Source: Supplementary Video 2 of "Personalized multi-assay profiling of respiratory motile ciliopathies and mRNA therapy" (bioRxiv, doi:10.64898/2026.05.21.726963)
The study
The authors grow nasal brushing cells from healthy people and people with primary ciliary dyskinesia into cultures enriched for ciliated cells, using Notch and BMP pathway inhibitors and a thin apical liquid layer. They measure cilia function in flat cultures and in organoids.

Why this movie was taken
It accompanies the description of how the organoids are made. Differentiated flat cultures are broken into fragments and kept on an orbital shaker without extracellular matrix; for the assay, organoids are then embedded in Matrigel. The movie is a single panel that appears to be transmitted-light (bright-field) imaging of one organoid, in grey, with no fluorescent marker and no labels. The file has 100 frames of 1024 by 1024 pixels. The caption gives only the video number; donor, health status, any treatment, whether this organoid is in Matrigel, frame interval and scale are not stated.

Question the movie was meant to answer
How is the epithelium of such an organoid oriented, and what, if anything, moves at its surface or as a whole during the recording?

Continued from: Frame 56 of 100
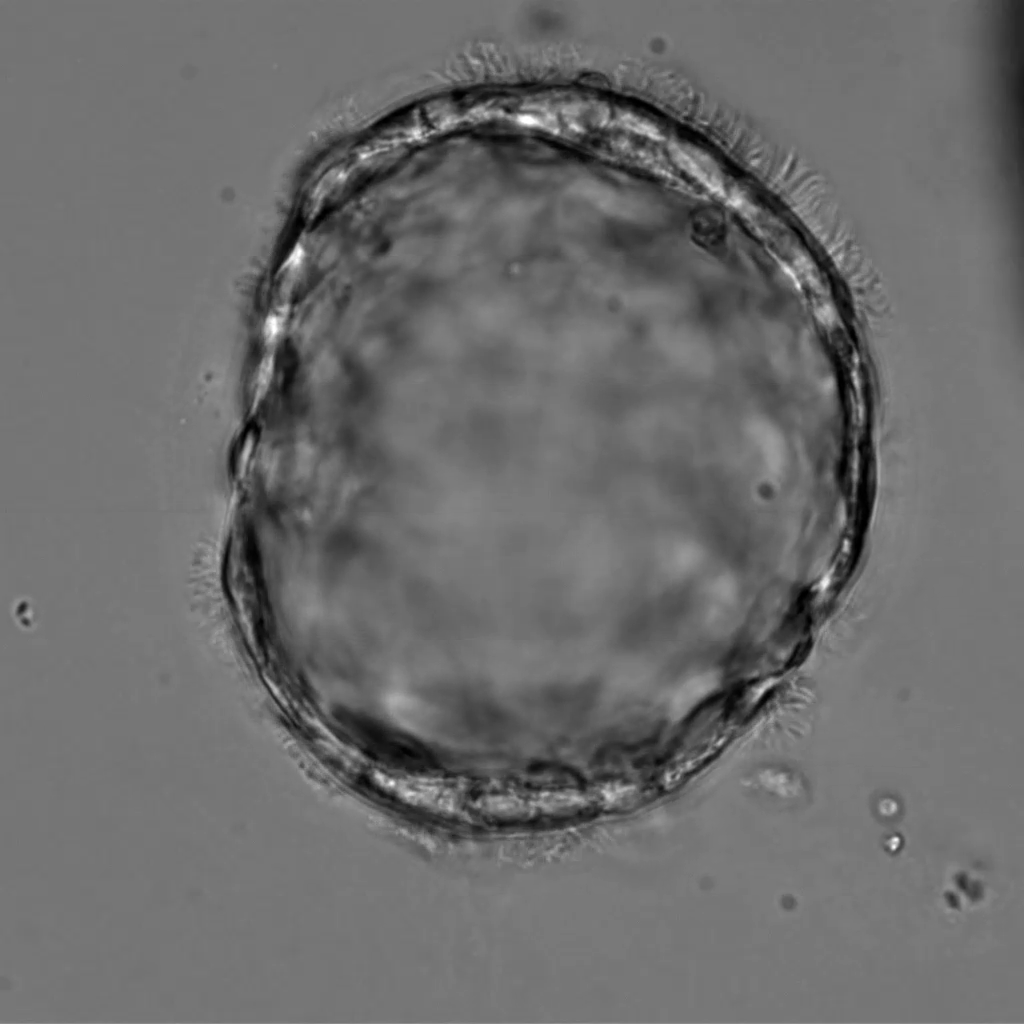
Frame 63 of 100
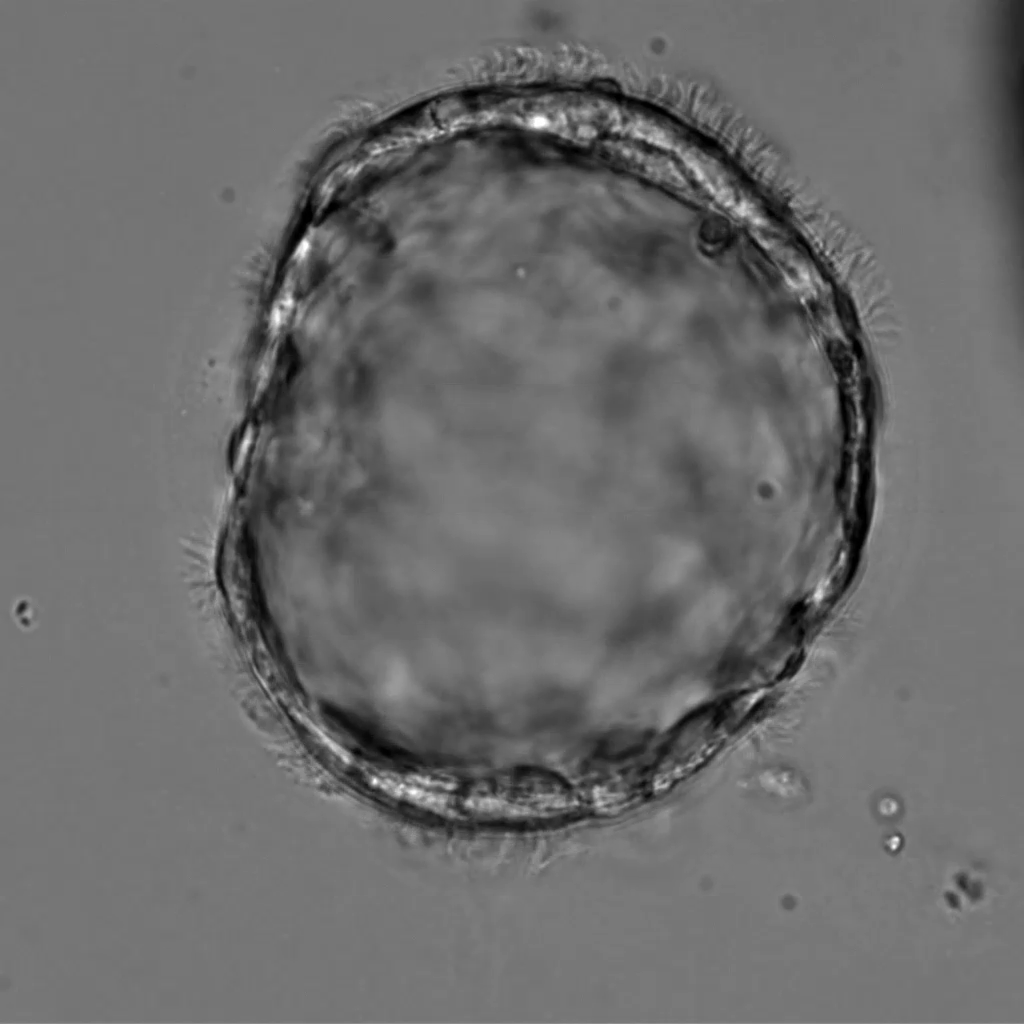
The cilia speed the shell up into another clockwise pulse, from about 0.2 to nearly 0.4 degrees per frame and about two degrees in all, while it rolls slowly through focus. The bright cells of the left wall climb, those in the top wall move right, and the rounded cell inside the upper right moves right and down with its neighbours.

A tiny bright particle seen within the cavity's outline also shifts right and slightly down, by about what this turn predicts, whereas the dark dots stay put. It is either stuck to an out-of-focus wall or suspended in lumen fluid that co-rotates with the shell; one focal plane cannot separate these.

The roll sharpens cilia at the upper left and lower left and reveals a domed cell bulging inward from the bottom wall. Cilia beneath that wall stand out longer while the lower-right fan folds away, and top cilia become more hooked, all consistent with beating.

The speck outside the left wall climbs somewhat farther than the cells beside it, and a fainter one farther out rises less. That fits fluid moving clockwise near the surface and weakening outward, although loose tethering by mucus remains possible.

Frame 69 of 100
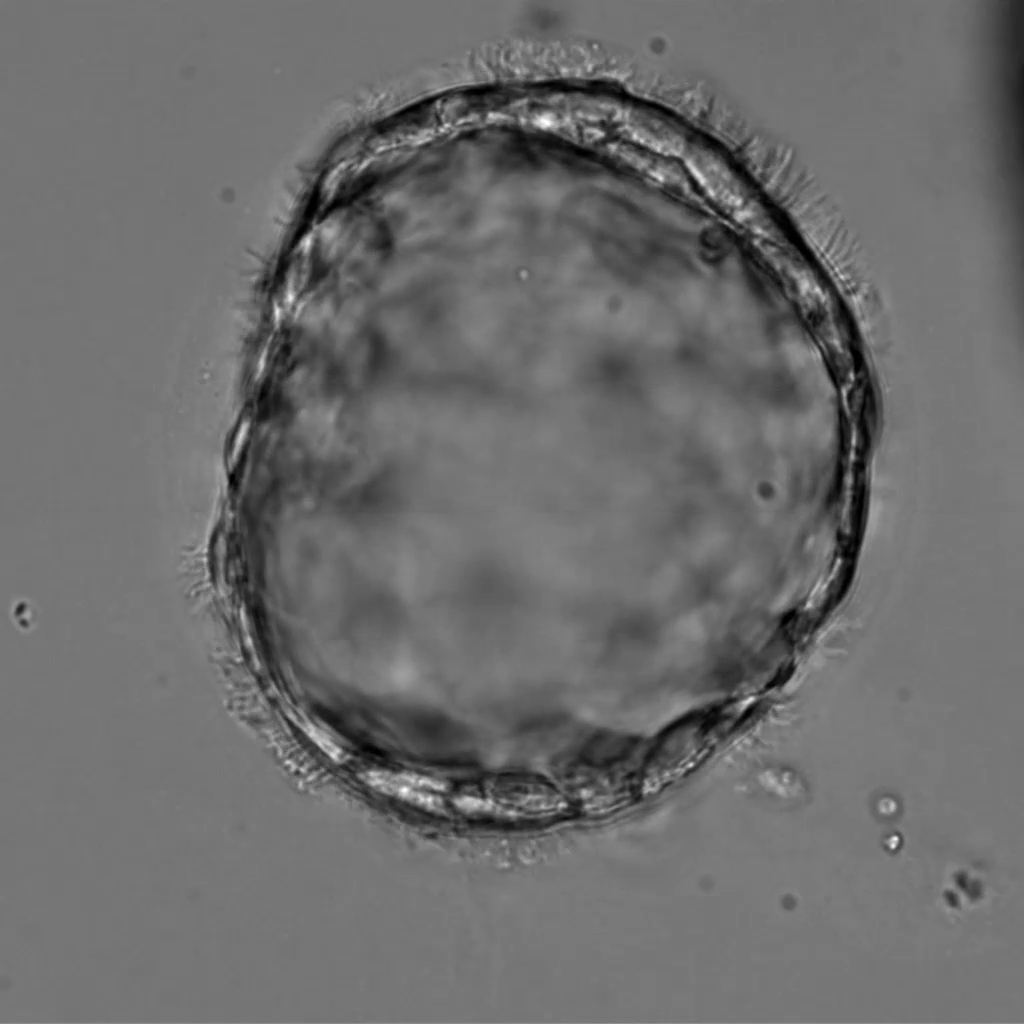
The shell's clockwise turn slows again, to about 0.1 degrees per frame by frame 69 and about 1.5 degrees in all, and the whole organoid slips slightly sideways, to the left. The domed cell at the bottom slides clearly left and flattens in outline, whereas the bright spot in the top wall moves only about half as far to the right. A leftward shift of the whole shell adds to motion at the bottom and subtracts from it at the top, and its measured size is enough to explain the mismatch, so there is no need for cells sliding within the epithelium. Such a sideways push is expected when patches around the rim thrust unequally: their forces then fail to cancel as well as leaving a net torque.

Blurred shading seen through the cavity hints at roll: a dark patch drifts left while a pale one nearby shifts slightly right. If these are out-of-focus cells in opposite caps of the shell, their opposing motion supports rolling, though overlapping shadows limit this.

The roll fills out the lower-left fringe, reveals a lens-shaped cell bulging from the left wall and blurs the rounded cell inside the upper right. Left-hand cilia change from spread to straighter and slanted, while those at upper right also change shape, as continued beating would produce. The speck outside the left wall almost stops.

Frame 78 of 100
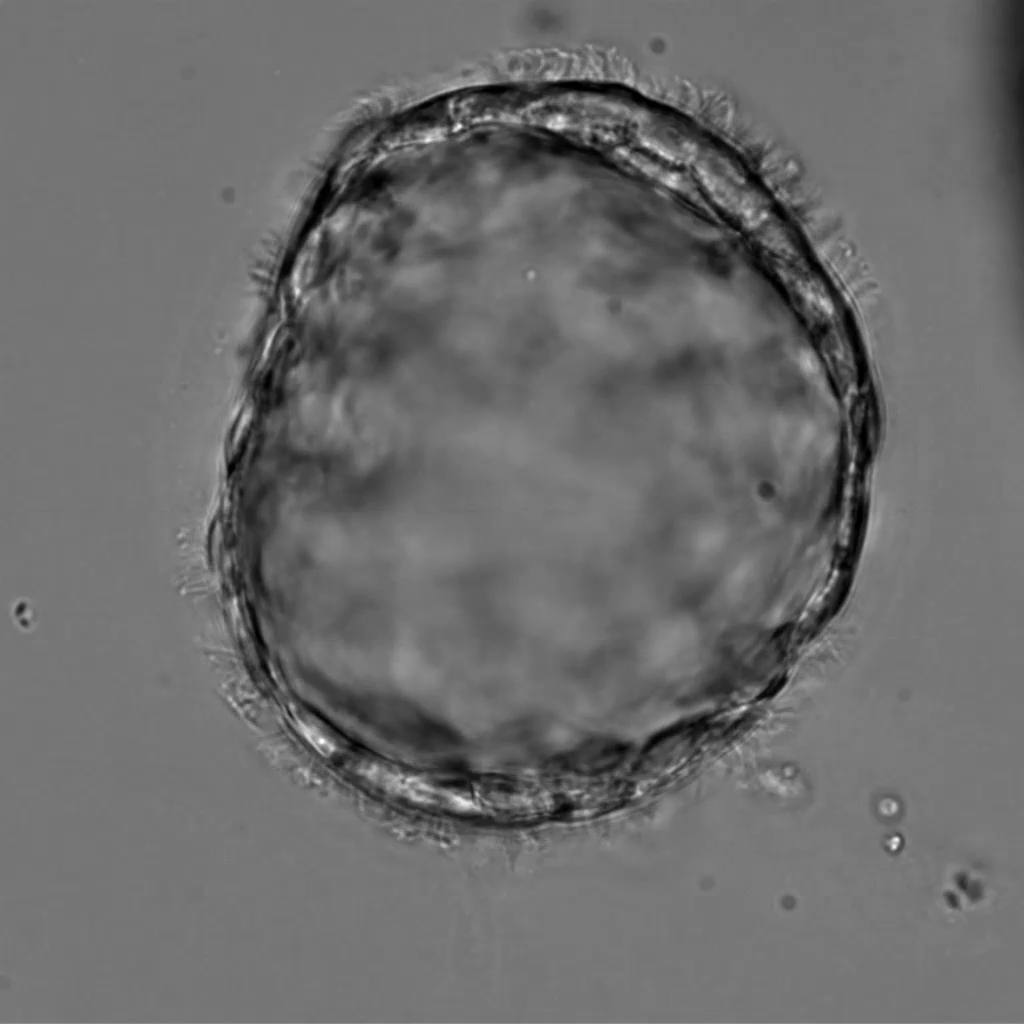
The cilia drive a further clockwise pulse, about two degrees in all and fastest near frame 76, while the shell rolls through focus. The bright spot in the top wall moves right and the left-wall cells climb; the bottom cell moves left and loses its domed outline, as a changing section would produce. The bright particle within the cavity's outline turns by about the same angle as the wall, still compatible with attachment or co-rotating fluid.

Upper-right cilia switch from straight to curled, while those at the top arch into hooks sharing a similar bend, suggesting that neighbours there are aligned. The tuft beside the lower-right fold spreads into a fan again, about one beat after its last fan, whereas the sharper tuft at the upper left probably reflects roll.

The speck outside the left wall, if it is the same one, climbs about twice as far as the adjacent cells. That weakens mucus tethering and favours local flow or ciliary transport running clockwise. The counterclockwise strokes of the right-hand tufts therefore probably do not hold everywhere: patches may beat in different directions, the turn reflecting their net torque.

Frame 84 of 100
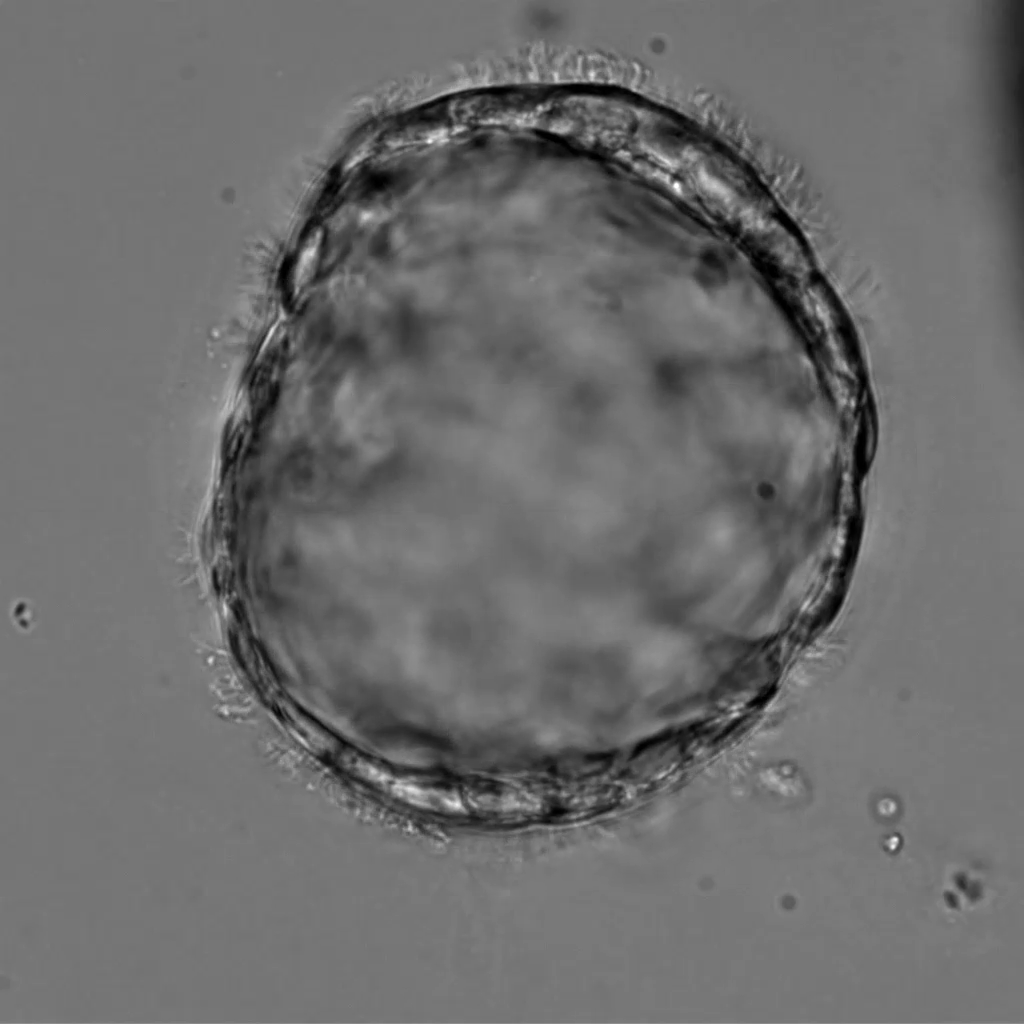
The shell's clockwise turn eases to about 1.3 degrees in this interval, and it shifts slightly left again, while roll through focus is easier to follow from the cells seen through the cavity. Near the left wall a ring-shaped body, probably a rounded cell in an out-of-focus cap of the shell, sharpens almost in place, while a small dark spot below it drifts toward the wall. Both would be expected if roll carries cap epithelium toward the focal plane. The bright particle in the cavity's outline fades with little sideways movement, so it too is probably changing depth.

The bulge on the right wall slides down and a cell border in the bottom wall moves left, but the notch in the left wall stays at nearly the same height as it sharpens beneath a newly distinct elongated cell. With the shell moving sideways as well as turning, one flank can stand nearly still while the others advance; the deeper notch is more likely a new section than constriction. Cilia at the top and upper right change from hooked to straighter, consistent with beating.

The speck outside the left wall, if the same one, hardly climbs here either. Its movement therefore comes in bursts with pauses between, much as the shell's own turning does, rather than as a steady clockwise stream.

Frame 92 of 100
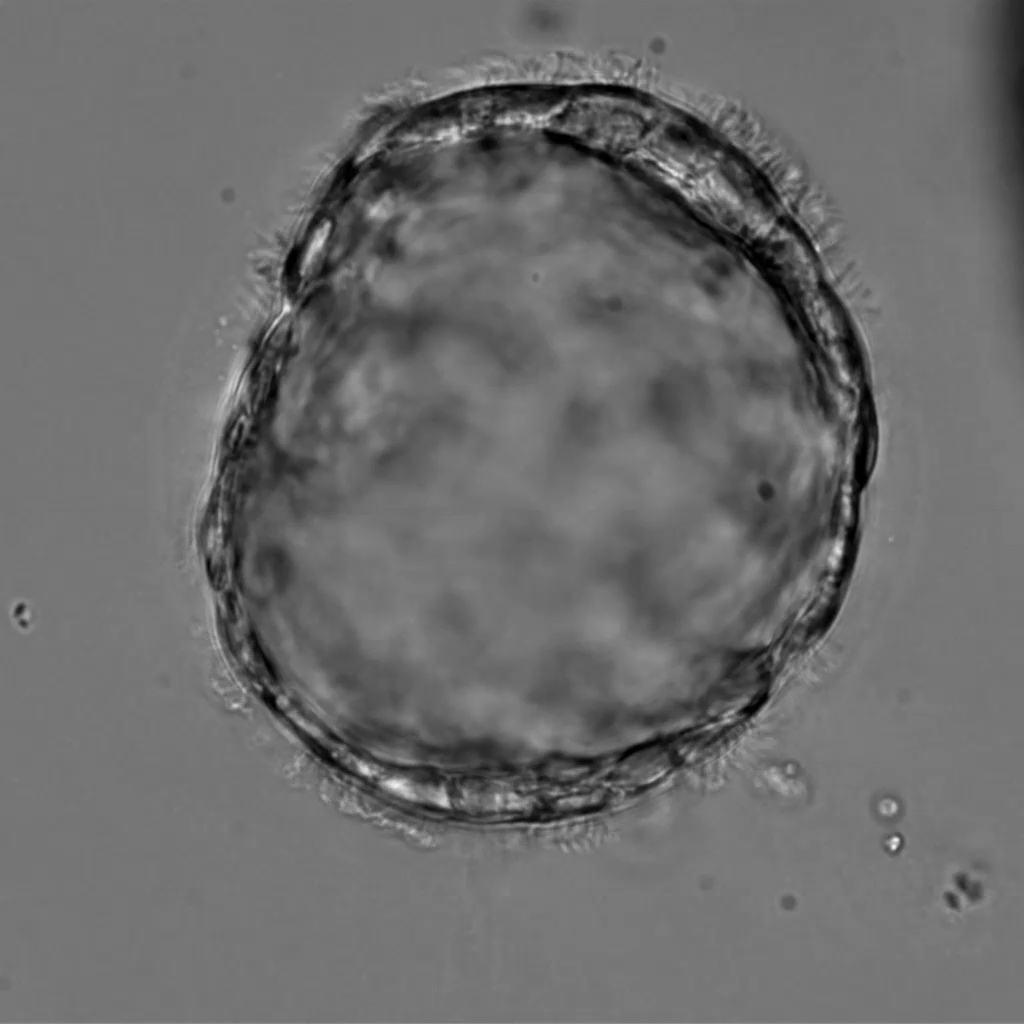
The cilia keep turning the shell clockwise by about two degrees, and its roll continues to carry cells between the cap and the rim. The small dark spot that was drifting toward the left wall now lies beside it as a larger rounded body, while the ring-shaped body above it blurs into the wall's shadow. The particle within the cavity's outline has changed from bright to dark almost in place, as a small object does when it passes through focus, so it is moving in depth.

The elongated left-wall cell and its notch rise together, and polygonal cell borders sharpen in the thick top wall. A smooth bulge replaces a tuft on the left wall and cilia reappear beneath the lower wall, showing ciliated and apparently bare cells interspersed. The top cilia change from hooked to straighter and slanted, consistent with beating.

The speck outside the left wall again climbs roughly with the cells, so tethering or surface drag explains it as well as independent ciliary flow.

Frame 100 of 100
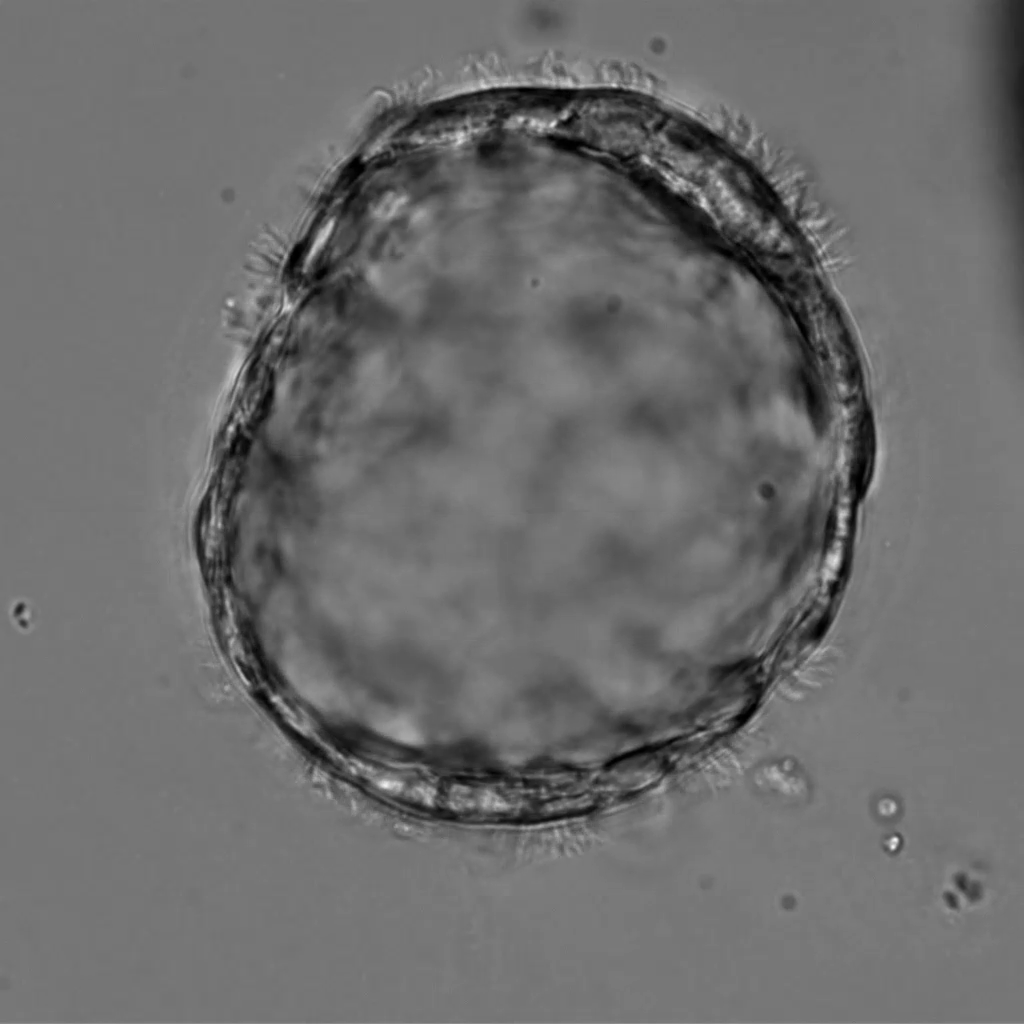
The ciliated shell ends the recording still turning clockwise, by about 1.4 degrees here, slowest near frame 95 and speeding up again at the close, and still rolling through focus. Cell borders in the thick top wall move right, bright cells in the bottom wall move left, and the rounded body beside the left wall gradually merges into the wall's shadow, as expected if roll carries cap epithelium to the rim.

The top cilia change from slanted and straight to hooked, so beating continues. Roll reveals cilia just below the left-wall notch, and a splayed tuft stands out below the lower-right fold. The outside speck now lies at the tips of those left-hand cilia, but it did not ride up with the wall: it climbs by nearly half a cilium's length while the notch and the elongated cell above it hardly rise. Cilia or the fluid they move therefore probably carry it clockwise over this stretch, even if mucus also holds it.

Overall, the movie shows an apical-out organoid with beating cilia that rotates as a nearly rigid body, about 22 degrees in plane, in pulses that recur about as often as the cilia beat. Ciliary thrust is the likeliest motor. The effective stroke can be read in only a few tufts, and beat frequency in hertz and the overall fluid flow remain unresolved.

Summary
The organoid is a closed shell of nasal epithelium with its ciliated, apical face outward, enclosing a lumen (frame 1). Its multiciliated cells bend their cilia, presumably by dynein-driven microtubule sliding, and the frames are close enough together to follow single strokes: a tuft repeats its shapes about every 16 frames. The shell turns clockwise while rolling through focus, probably one rotation about a tilted axis. In-plane turning sums to about 22 degrees by frame 100. It is not steady. The shell speeds up and slows down in six pulses, 13 to 19 frames apart and about 3 to 4 degrees each, nearly stopping around frames 17 and 33 and dipping less deeply later. Pulses and ciliary cycle share a period, which ties the rotation to the beat. The shell also slips sideways a little, as in frames 63–69. Wall cells largely keep their order and spacing, so it behaves almost as a rigid body.

Roll brings a broad ciliated stretch at the upper right into focus by frames 42–56, and more cilia at the upper left by frames 78–100; several briefer gains and losses of cilia elsewhere are stroke phases. The changing bulges and notches are probably new sections of an uneven shell, although slow local deformation is not excluded. The frame interval is unknown, so the beat has a period in frames but no frequency in hertz.

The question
The movie answers the question clearly for orientation and visible movement, and partly for mechanism. The epithelium is apical-out: cilia project outward in frame 1 and from many parts of the rim in frames 56, 78 and 100, with none resolved projecting into the lumen. Cilia move at the surface, and the organoid rotates as a whole while debris outside stays nearly in place. In other work, healthy nasal spheroids also spin by their own cilia, though not all do (PMC5364668). At the right and lower right, cilia sweep counterclockwise extended and return as hooks near the wall (frames 10–32), which read as effective and recovery strokes and would turn the shell clockwise by reaction. That cilia drive the rotation is still an inference, without an immotile control. Overall fluid flow remains unresolved, and donor health cannot be judged.

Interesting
First, rotation comes in pulses at the beat period, although individual tufts are out of step with each other and with the pulses. Many patches must still sum to a torque that swells and fades each beat. Shallower dips after frame 40 may mean that the patches drift further out of step; confidence is high for the pulses, low for the cause. Longer high-speed recordings mapping beat phase around the shell would test this.

Second, debris close to the lower-right cilia shifts only very slightly, trembling at a rhythm close to the beat, while the shell turns. Yet a speck beside the left wall climbs clockwise in bursts, outpacing the wall in frames 69–78 and 92–100. The organoid may spin within a thin fluid pocket inside gel or mucus, with patches on the left pushing differently from those on the right; confidence is low. Tracer beads, with and without Matrigel, and basal-foot orientation would distinguish these.

Third, the wall ranges from a thick, densely ciliated upper right to a thin, mostly bare-looking right side (frames 56–100), and rounded cells adhere inside (frames 1–56). Thin regions may hold stretched or non-ciliated cells, and the inner ones may be extruding or dying basally. Confidence is moderate for thickness, low for identity. Three-dimensional staining for acetylated tubulin, basal-cell p63 and cleaved caspase-3 would test this.

